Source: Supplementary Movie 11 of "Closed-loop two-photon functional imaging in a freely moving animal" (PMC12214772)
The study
The authors build a two-photon microscope that tracks one neuron in an unrestrained, crawling Drosophila larva and images the volume around it (here 150 x 150 x 50 µm).

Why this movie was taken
It is a control. Mooncrawler Descending Neurons (MDN, brain command neurons for backward crawling) express calcium-insensitive GFP and mCherry instead of a calcium indicator. The green scale is set low, so labelled cells saturate. Top left: infrared image of the larva, with stage motion added back; pink dots, approximate tracked location; a white square on the body is a laser artifact; 1 mm bar. Bottom left: a trace, probably the green/red ratio of the tracked cell bodies (bars 1x, 5 s), shaded teal for forward and red for backward crawling. Right: unregistered maximum projections (XY with two side views) of GFP (top) and mCherry (bottom), 0 to 0.5 MHz, 50 µm bar; the dotted ellipse probably marks the tracked cell bodies. Printed clock: 1550 to 2022 s.

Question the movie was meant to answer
What green and red signal is present in and around the tracked cell bodies as the larva crawls, and does it change with behaviour?

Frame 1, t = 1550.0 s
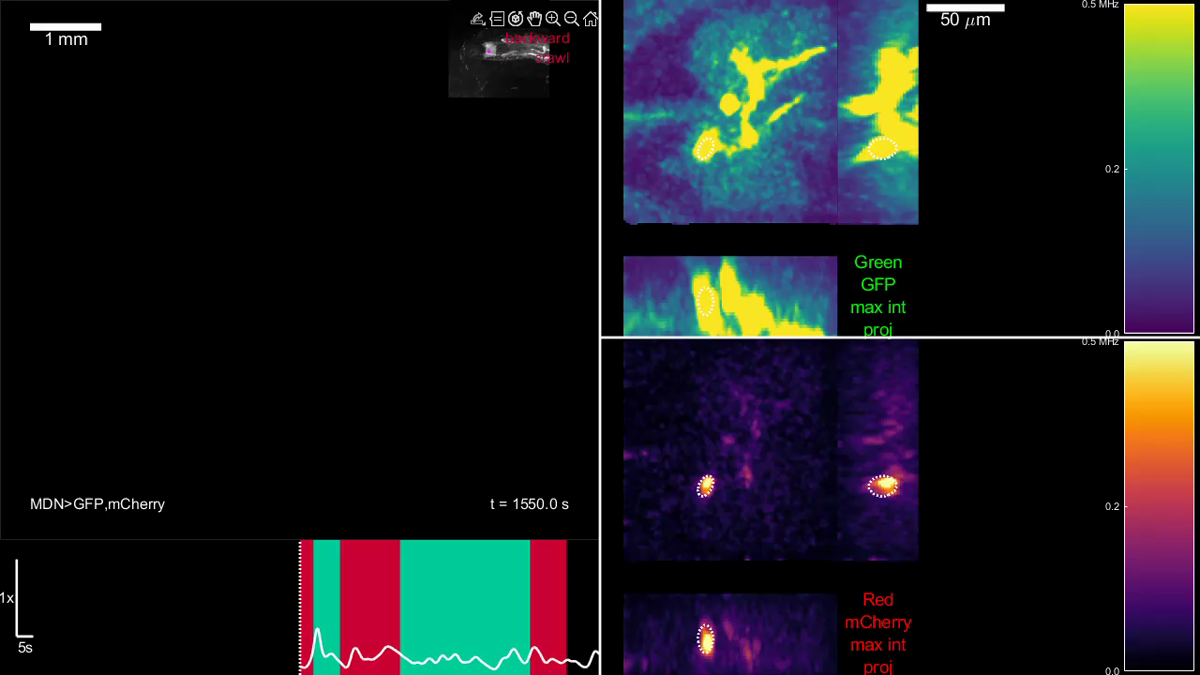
Mooncrawler Descending Neurons (MDNs) are command neurons: their cell bodies sit in the larval brain, and their axons descend to the nerve cord. Other work shows that activating them halts forward crawling and triggers backward waves of muscle contraction, partly through inhibition of a forward-promoting premotor neuron. Spiking normally lets calcium in, which an indicator would report. Here the MDNs carry GFP and mCherry that do not sense calcium, so changes in their ratio should come from tissue movement, tracking error, overlapping structures or noise rather than firing. The test is whether such changes could mimic activity tied to crawling direction.

At the start the larva is scored as crawling backward. GFP fills the tracked cell body, a second rounded profile nearby that may be another MDN soma, and thick branching processes, all saturated at this scale. Weaker green signal across the surrounding brain could be autofluorescence, scattered light or weak expression. mCherry is concentrated in the tracked soma and only faint elsewhere, perhaps because it is retained in the nucleus or cell body, which makes it the cleaner tracking landmark. The ratio trace plotted ahead already fluctuates, with its largest early peak just after a switch to forward crawling, so the baseline is not perfectly flat even without a calcium sensor.

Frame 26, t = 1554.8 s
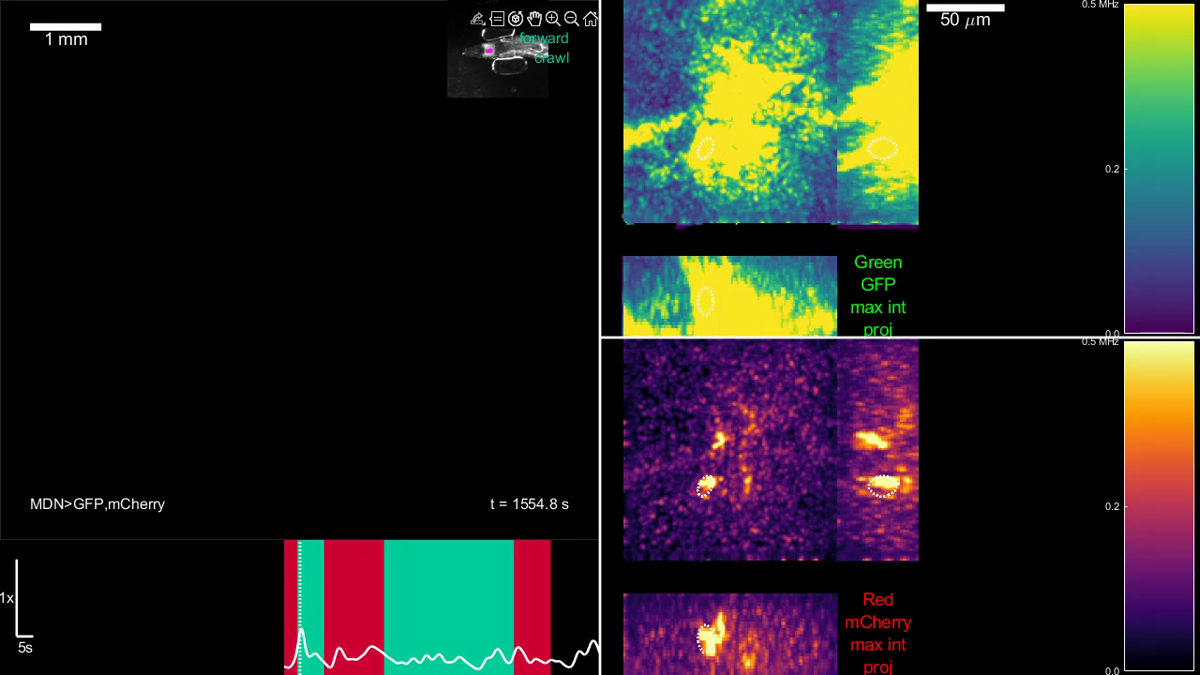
The larva switches from backward to forward crawling at about 1554 s, and the tracked MDN's green/red ratio reaches its early peak about a second later. GFP cannot report a calcium burst, so this peak is a false transient coinciding with a change in behaviour.

GFP signal spreads until somata and neurites merge into one saturated mass. This begins during backward crawling and is fastest after about 1553 s. mCherry and the surrounding tissue also brighten and become grainier, with mCherry background rising about 2.5-fold. New protein synthesis could not do this in seconds. More likely, excitation or sampling changes as the brain moves, perhaps with tissue shifting in depth. The merging is mainly display saturation: at the higher green scale of the paper's companion movie of this recording, the somata stay distinct. The red reference therefore does not cancel the brightening fully.

The tracked soma's mCherry dims briefly near 1554 s, then recovers, slightly off-centre in its ellipse. A second mCherry spot now stands out at the neighbouring rounded GFP profile, strengthening its identification as another MDN soma; each brain lobe has two MDNs (PMC6097840).

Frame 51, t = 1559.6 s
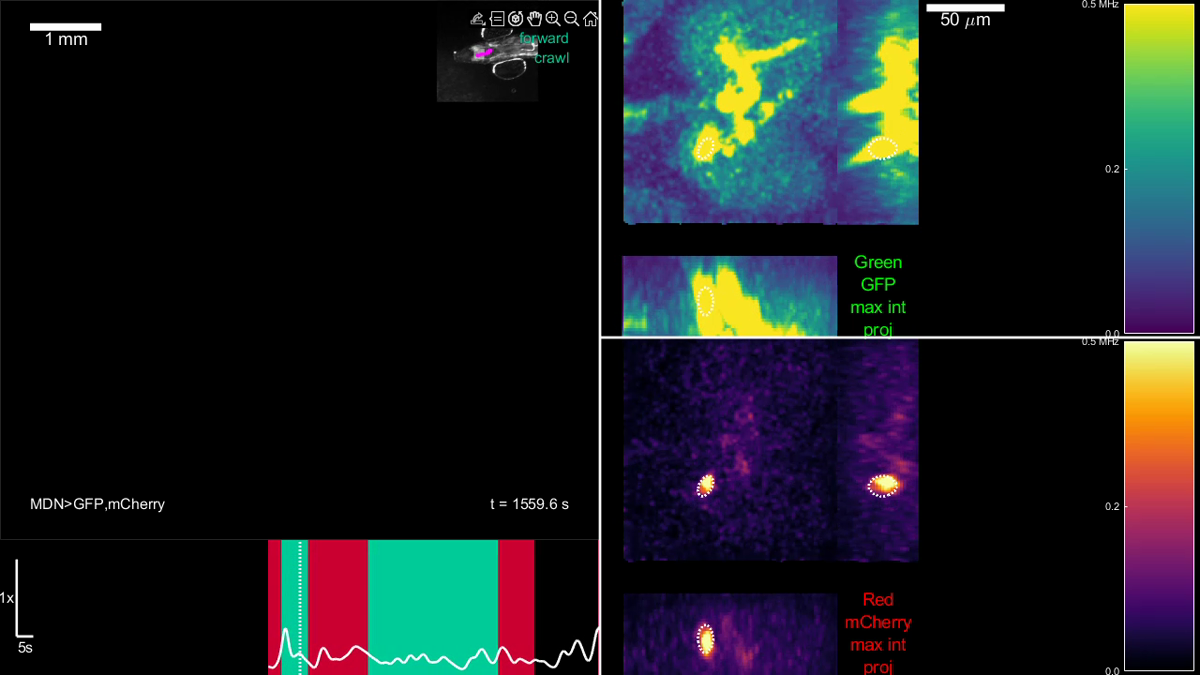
As the larva keeps crawling forward, the tracked MDN's ratio falls from its false peak to a lower level, with only a small second bump near 1559 s. A signal that rises and falls within seconds under steady forward crawling would look much like a calcium burst, yet this neuron carries no calcium sensor.

The saturated GFP mass shrinks back steadily into distinct somata and thick neurites, and mCherry background fades over the same period. This quick recovery argues against changes in protein level or lasting bleaching, and favours brain movement altering excitation or sampling. Bright voxels at the volume's edge around 1556 s fit uneven sampling.

The tracked soma's mCherry stays bright and well centred in its ellipse, so losing the cell probably does not explain the drop. The second mCherry spot dims with the background but remains at the neighbouring GFP profile, about 31 µm from the tracked soma, so a dimmer second MDN soma still fits best.

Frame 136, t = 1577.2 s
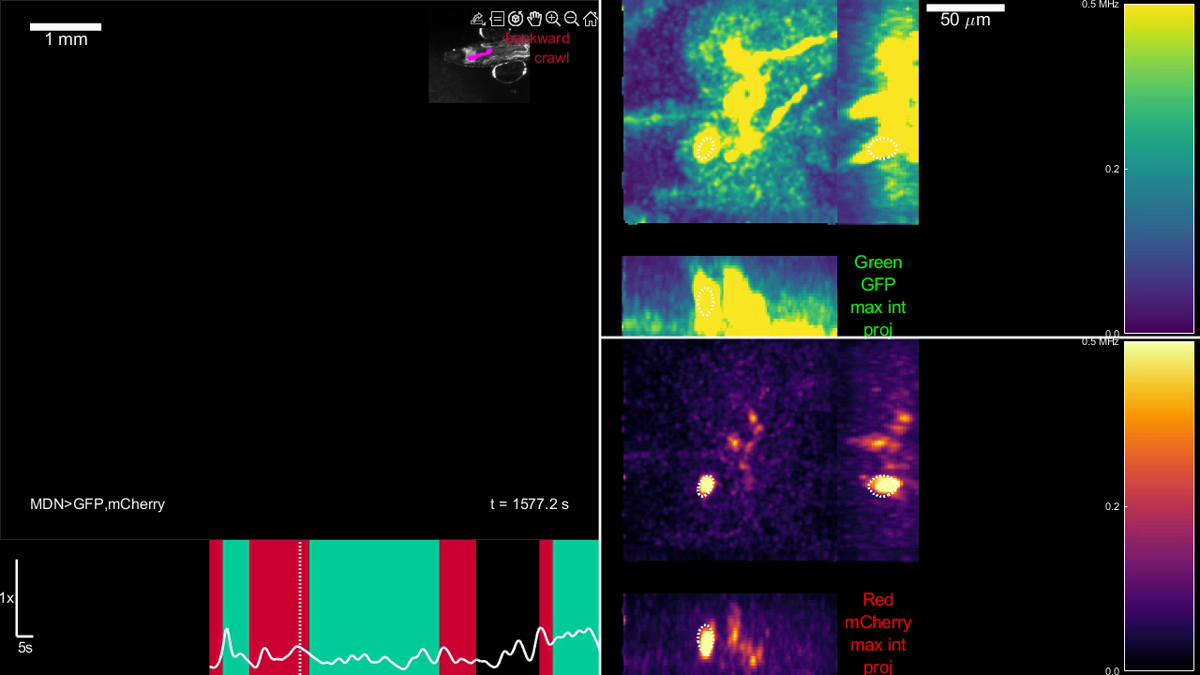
The larva switches to backward crawling at about 1562 s and stays in it. The tracked MDN's ratio makes two modest bumps, near 1566.5 s and 1576 s. A rise during backward crawling is what an active MDN would be expected to show, so this is the more misleading artifact. However, both bumps are only about half the height of the false peak seen during forward crawling, so the error does not follow direction reliably.

Each bump comes with a brief swing of the labelled branches around the tracked soma, about 12° near 1565 s and about 10° near 1575–1577 s, so brain rocking probably contributes to both. Near 1566 s the soma's mCherry looks weaker while bright voxels return at the volume's edge, fitting uneven sampling. At 1577 s the soma's mCherry is strong and centred, while GFP broadens around it.

A second GFP neurite becomes a continuous process within seconds, which suggests repositioning rather than growth. Discrete mCherry spots brighten along the medial GFP-rich branches after 1574 s, so red is not confined to the tracked soma. One lies at the second soma; the others may be mCherry in neurites, or GFP bleed-through.

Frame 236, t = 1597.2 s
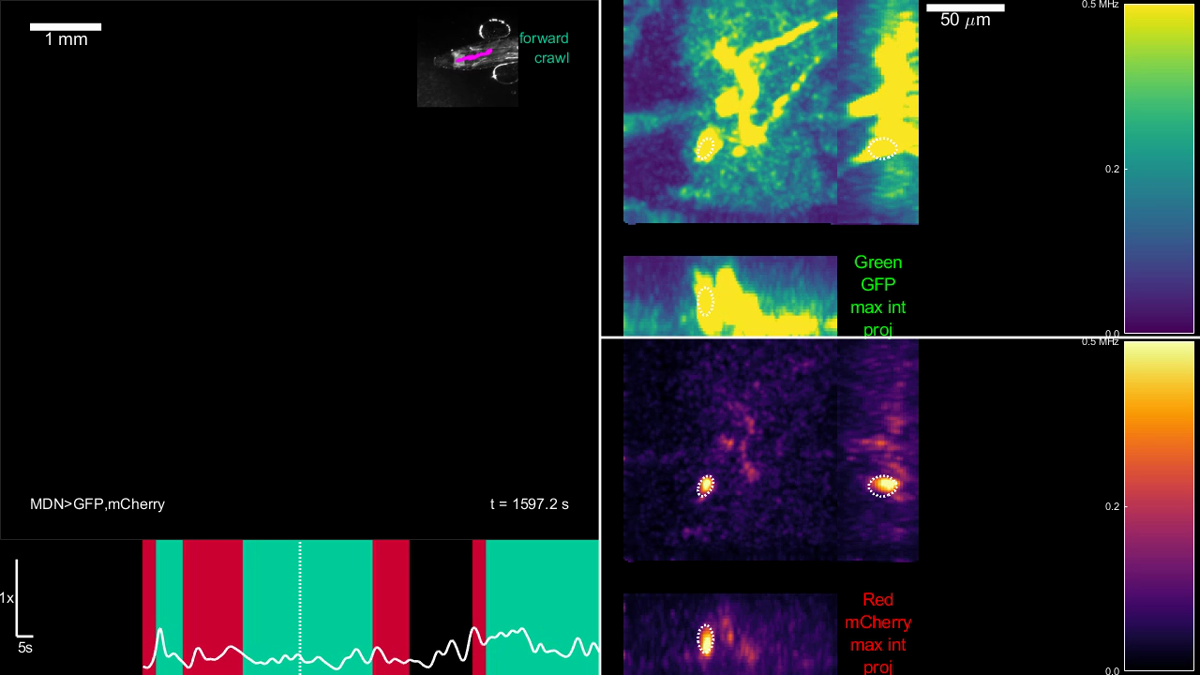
The larva returns to forward crawling at about 1580 s, and the tracked MDN's ratio slides from its backward bump to a low, gently rippling baseline for the rest of the interval. With a calcium indicator, this fall would look like a backward-command neuron going quiet. Here it cannot report spiking, so one matching transition is weak evidence, especially as the ratio's largest early peak came in forward crawling.

GFP contracts into distinct somata and branches, and the medial mCherry spots fade mostly by about 1580 s. The spots keep roughly the same arrangement along the branches, so they probably come from real structures rather than noise, though GFP bleed-through remains possible.

By 1597 s the tracked soma's mCherry is smaller and dimmer than at 1593 s but stays within its ellipse, while GFP around it also looks narrower. The ratio hardly moves, so a shared loss of excitation or collection efficiency, probably from brain movement, is largely cancelled by the red reference.

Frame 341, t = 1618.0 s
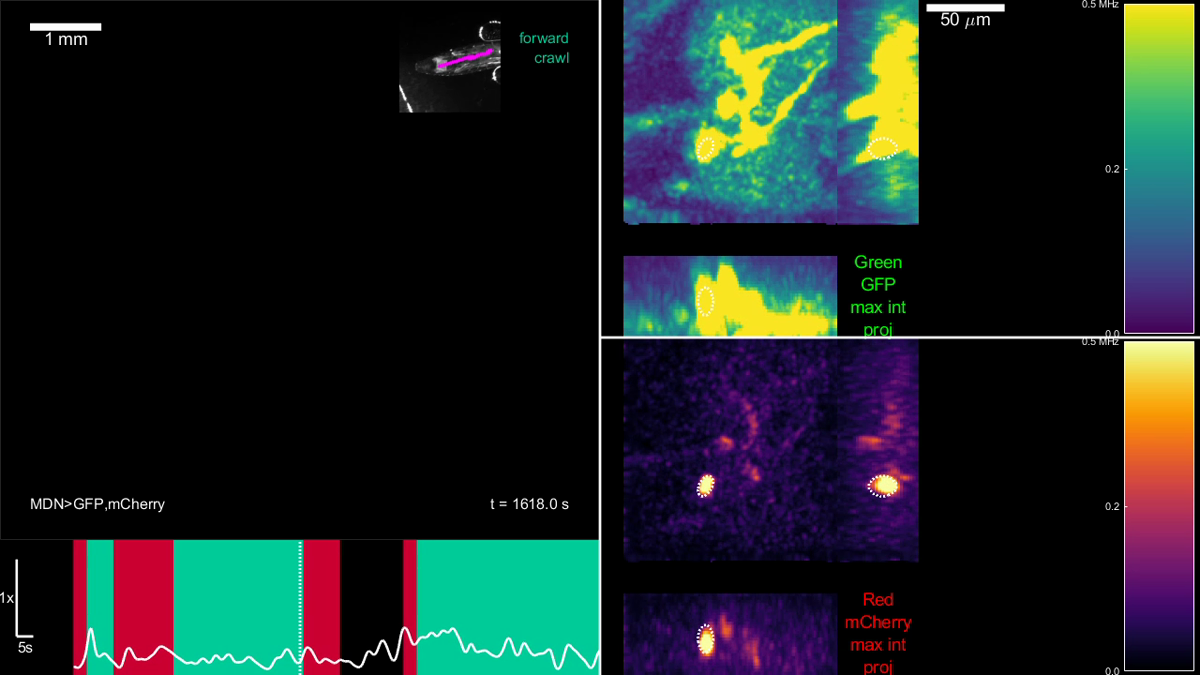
The larva crawls forward throughout, with a net advance of only about a quarter of a millimetre, and the next switch to backward crawling is about a second away. The tracked MDN's ratio makes a shallow bump near 1603 s, sinks to a low at about 1608 s, then rises to a larger bump near 1614 s. The bumps are irregular and few, so they cannot be assigned to peristaltic strides.

The soma's mCherry recovers from its dip by about 1600 s and is bright and centred at 1618 s. GFP-rich neurites thicken over the last few seconds, and the thinner one becomes continuous again, probably through repositioning. The ratio is just starting to rise, before backward crawling is scored; with a calcium sensor, that could pass for a command preceding movement. Other work reports that MDN calcium does rise before reversals (PMC10303936), so this false lead matters.

The small mCherry spot at the neighbouring rounded GFP profile persists, which fits a dimmer second MDN soma.

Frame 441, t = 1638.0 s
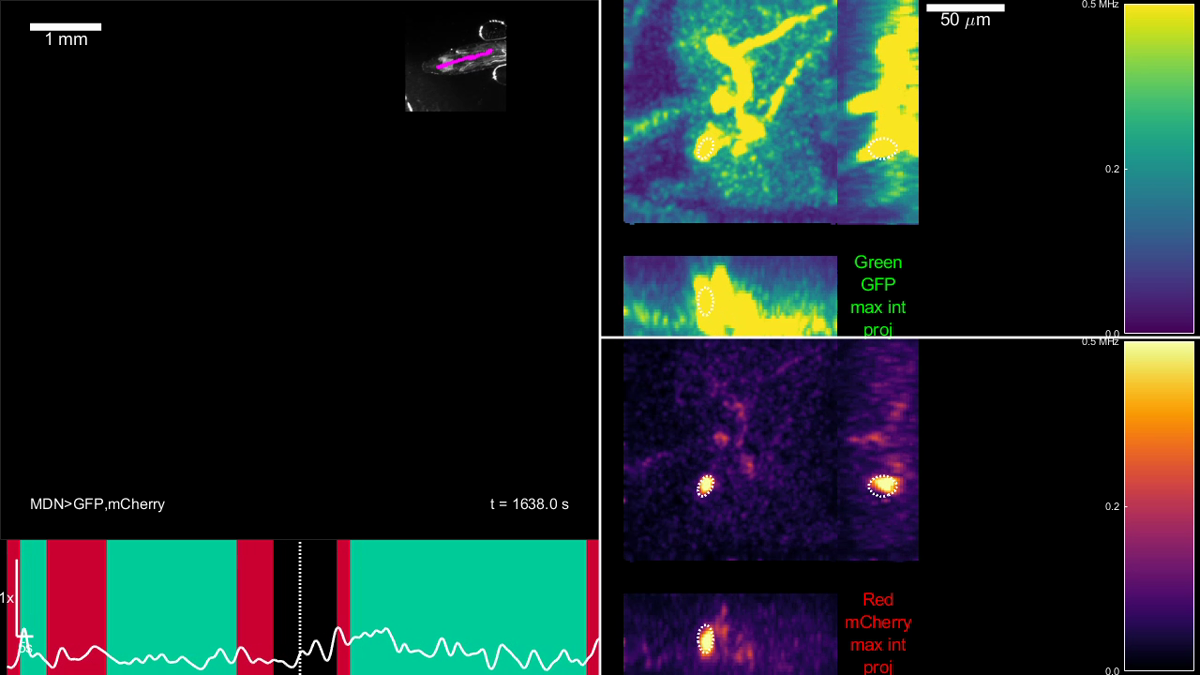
The larva is scored as crawling backward from about 1619 to 1630 s, then leaves scored crawling, perhaps to pause or reorient. Its body barely shifts throughout. The tracked MDN's ratio peaks near 1620 s, at about half the early false peak's height, then falls by about 1624 s, well before the backward bout ends. The backward state therefore does not hold the ratio up. A calcium indicator could have made this look like a brief command burst at backward onset.

GFP-rich neurites look broadest around the ratio bump, then narrow; by 1638 s the thinner one is beaded again. A process running away from the main branches also brightens, so the brain has probably shifted or tilted rather than dimmed uniformly. The soma's mCherry stays bright and within its ellipse, making gross tracking loss unlikely. Near 1621 s isolated bright mCherry voxels appear at the volume's edge, consistent with uneven sampling.

The ratio bottoms at about 1635 s and by 1638 s has already climbed to a small bump outside any scored crawl, so these fluctuations do not require a scored crawling bout.

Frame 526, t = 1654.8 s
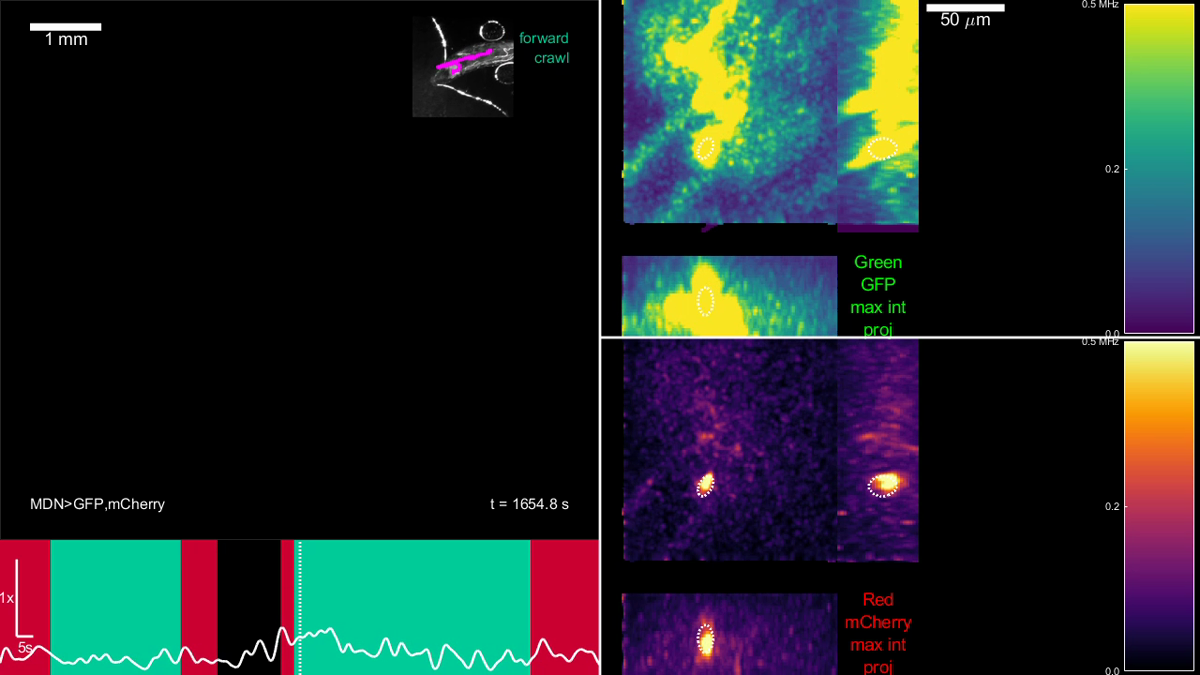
The larva turns its head. Until about 1648 s it stays outside scored crawling and does not travel; then its head bends sharply to one side, over a backward bout of about four seconds (1649–1653 s) and into forward crawling on a new heading. A bright curved line, probably the edge of a liquid film, has reached its head by 1644 s and may have prompted the turn, though no cause can be seen.

The brain swings with the head: between 1648 and 1651 s the labelled branches turn by about 45° around the tracked soma, then partly swing back. The branches do not vanish; they point a new way and later overlap on this saturated display.

The tracked MDN's ratio makes separate bumps near 1638.5 and 1643 s, falls back at 1646 s, then climbs in about three seconds to a peak at backward onset, as high as the early false peak. With a calcium indicator this would strongly resemble a command launching a reversal, so the brain movement of a head turn can probably mimic it. The soma's mCherry dims sharply at 1648.4 s, so a weakened red reference may contribute, but it soon recovers and stays tracked.

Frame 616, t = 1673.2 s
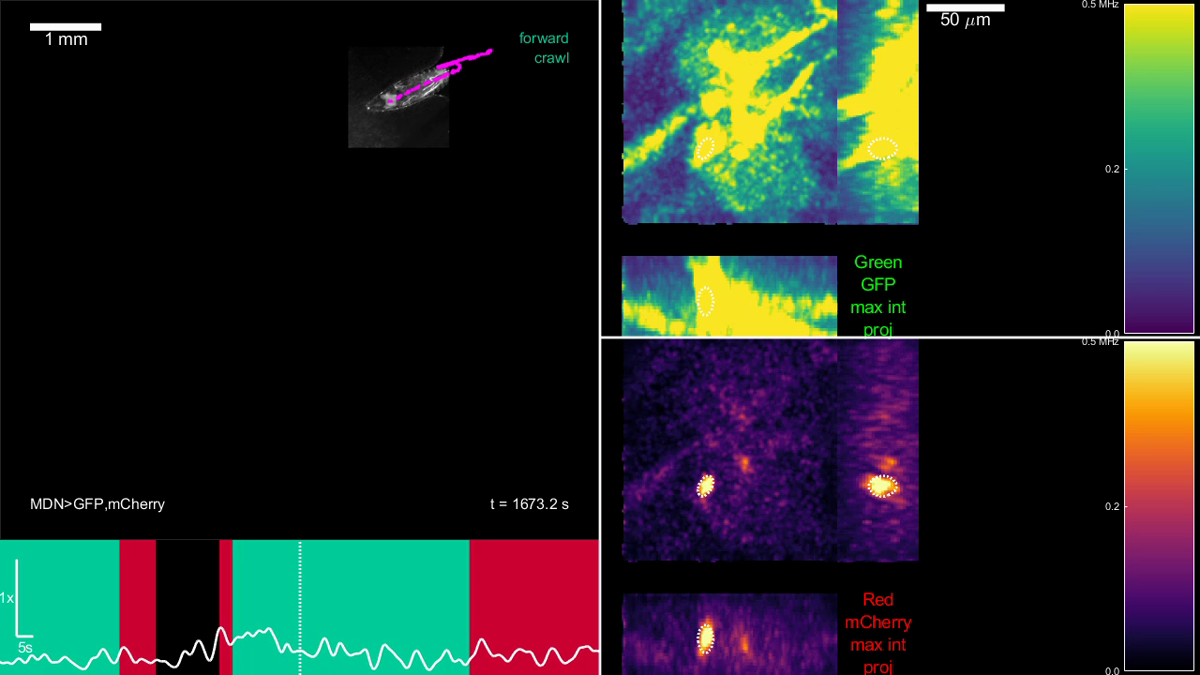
The larva crawls forward throughout on its new heading, covering about 0.9 mm, faster than in its earlier forward stretch. The tracked MDN's ratio nevertheless stays high until about 1664 s, then falls by about 1668 s, makes a smaller bump near 1669 s and levels off lower. A calcium indicator would have suggested that a backward-command neuron stayed active for eleven seconds of forward crawling and then went quiet, so false signal can be sustained as well as brief.

The brain rocks in small, rapid swings as the larva advances and turns slowly back toward its earlier orientation. GFP around the soma merges on this saturated scale, but in the companion movie at a higher green scale the soma stays separate from the branches during the plateau, so stacked neurites are unlikely to explain it. Tissue in both channels is brighter during the plateau, fitting imperfect correction, yet it stays fairly bright after the ratio falls, so the cause remains open.

Between about 1672 and 1673 s the branches open into distinct somata and long processes. Bright edge voxels again suggest uneven sampling. The soma's mCherry stays bright within its ellipse, so the tracker keeps the cell.

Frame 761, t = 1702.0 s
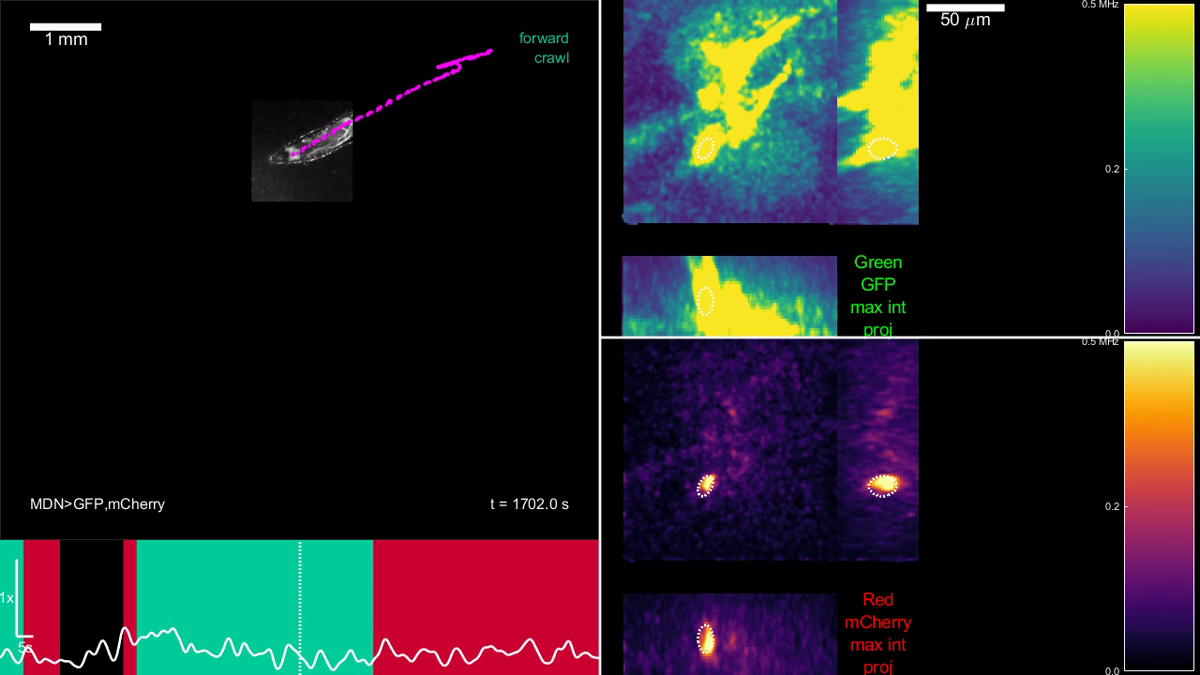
The larva crawls forward the whole time, advancing about 1.5 mm. Its tracked path is broken into fairly regular clusters about 0.15 mm apart, roughly one every 2.5 s, which probably mark the pause-and-advance of peristaltic strides carrying the brain along. The labelled branches also rock back and forth every few seconds. The tracked MDN's ratio ripples below its earlier plateau, with bumps near 1680, 1685, 1692 and 1699 s and a dip near 1695 s. With a calcium indicator this could pass for rhythmic firing, but at five to seven seconds apart the bumps are too widely spaced to mark each stride.

The brain probably keeps tilting or shifting: the process running away from the soma loses its saturated GFP by about 1678 s and stays faint, while the long medial branches remain. Around 1697 s the soma's mCherry dims, GFP broadens and bright voxels ring the volume. This fits uneven sampling, and the weakened red reference could contribute to the bump near 1699 s.

By 1702 s the soma's mCherry has recovered, slightly off-centre but still in its ellipse, and the ratio has fallen from its bump, so the tracker still holds the cell.

